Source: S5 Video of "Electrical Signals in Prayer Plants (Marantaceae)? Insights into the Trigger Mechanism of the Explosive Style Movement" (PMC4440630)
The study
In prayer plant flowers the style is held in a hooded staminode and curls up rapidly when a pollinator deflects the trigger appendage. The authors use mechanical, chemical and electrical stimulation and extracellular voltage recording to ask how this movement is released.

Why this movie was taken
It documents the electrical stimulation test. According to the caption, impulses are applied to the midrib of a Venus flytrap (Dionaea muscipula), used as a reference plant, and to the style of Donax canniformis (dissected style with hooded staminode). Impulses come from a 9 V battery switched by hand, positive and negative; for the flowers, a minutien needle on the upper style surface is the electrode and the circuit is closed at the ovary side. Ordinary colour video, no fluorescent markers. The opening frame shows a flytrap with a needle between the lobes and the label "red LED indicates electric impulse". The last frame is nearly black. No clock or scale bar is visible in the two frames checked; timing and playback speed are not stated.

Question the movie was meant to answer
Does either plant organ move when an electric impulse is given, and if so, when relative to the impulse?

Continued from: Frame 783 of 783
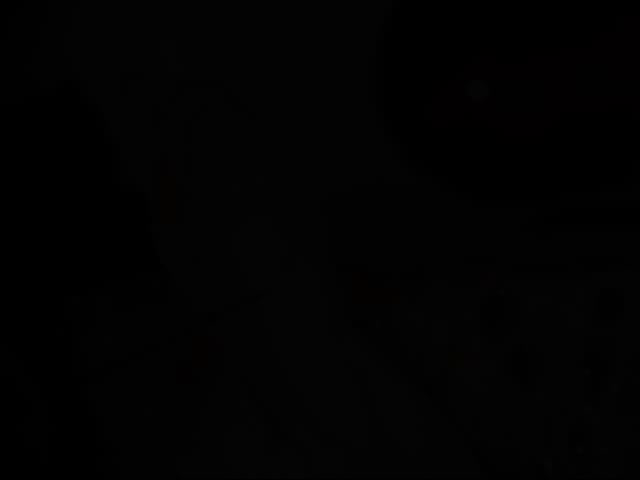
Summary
A flytrap leaf holds its lobes in a loaded open shape. In other work, trigger-hair action potentials lead to ion and water shifts that probably push the lobes past an instability. Here the trap was open at frame 103, received one visible pulse at about 175–185, was still open at 189, began to swing at about 191, had done most of its closing by 201 and had its teeth crossed by about 208. It then stayed in the captured state until the scene faded.

The *Donax* style is thought to store tension that the hooded staminode keeps in balance until the trigger appendage is deflected. In a related species the stretched upper epidermis probably supplies elastic energy, since the 0.03–0.2 second curl is too fast for turgor alone (PMC6309734). The first style stayed straight, with its head under the hood, through about 15 impulses near the basal plate: two isolated ones at 313–321 and 357–363, twelve brief ones between 413 and 489, mostly about six frames apart, and a longer one from about 493 into the scene change. The second, stimulated at the upper side, stayed set through about 19 impulses: an isolated one at 557–567, nine between 603 and 683, a longer one at 691–705, six between 711 and 761, and two in the final fade at about 768–773 and 777–781. Needle contact alone released neither style. Intervals are in frames because no clock is shown.

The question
The movie answers this partly. The flytrap moved after the impulse, not during it: motion began at about frame 191, roughly 16 frames after the pulse began and about 5 after it ended, and capture followed by about 208. Neither *Donax* style visibly moved. Pulse-free waits of about 44 and 54 frames after the onsets at 313 and 357 in the first flower, and about 46 after 557 in the second, exceed the flytrap's lag of about 33 frames from pulse onset to crossed teeth, if playback speeds match. The trains also outlasted that lag as a whole, but their later pulses overlap it. The responses to the impulses from 493, 768 and 777 were cut short.

The stillness fits mechanical release, but the film shows no voltage, dose or polarity, and no later mechanical test proves that these two styles could still curl. In the study's companion film of trigger deflection, a dissected *Donax* style does leave the hood and curl within a few frames, so opening the flower does not in general prevent release.

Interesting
1. One visible pulse closed the trap, whereas hair stimulation usually needs two signals. The current may have delivered enough charge directly, or fired several action potentials, as one slow hair deflection can (PMC7351144). I am moderately sure, since a very brief flash could be missed. Varying charge while recording surface voltage and calcium would test it.

2. Both styles stayed set although the flowers were dissected and a needle touched them (frames 323, 531). The remaining staminode and style may therefore be enough to hold the tension. I am fairly sure of the posture, but less sure that tension remains. Deflecting the trigger afterward, then cutting the hood or basal plate in turn, would test it.

3. The trap stopped with gaps between its teeth and held that shape (frames 213–257). Snapping and sealing may be separate steps, the first resting in a stable shape without further stimulation. Sureness is moderate, because filming was short. Longer filming with and without extra pulses, plus curvature measurements, would test it.

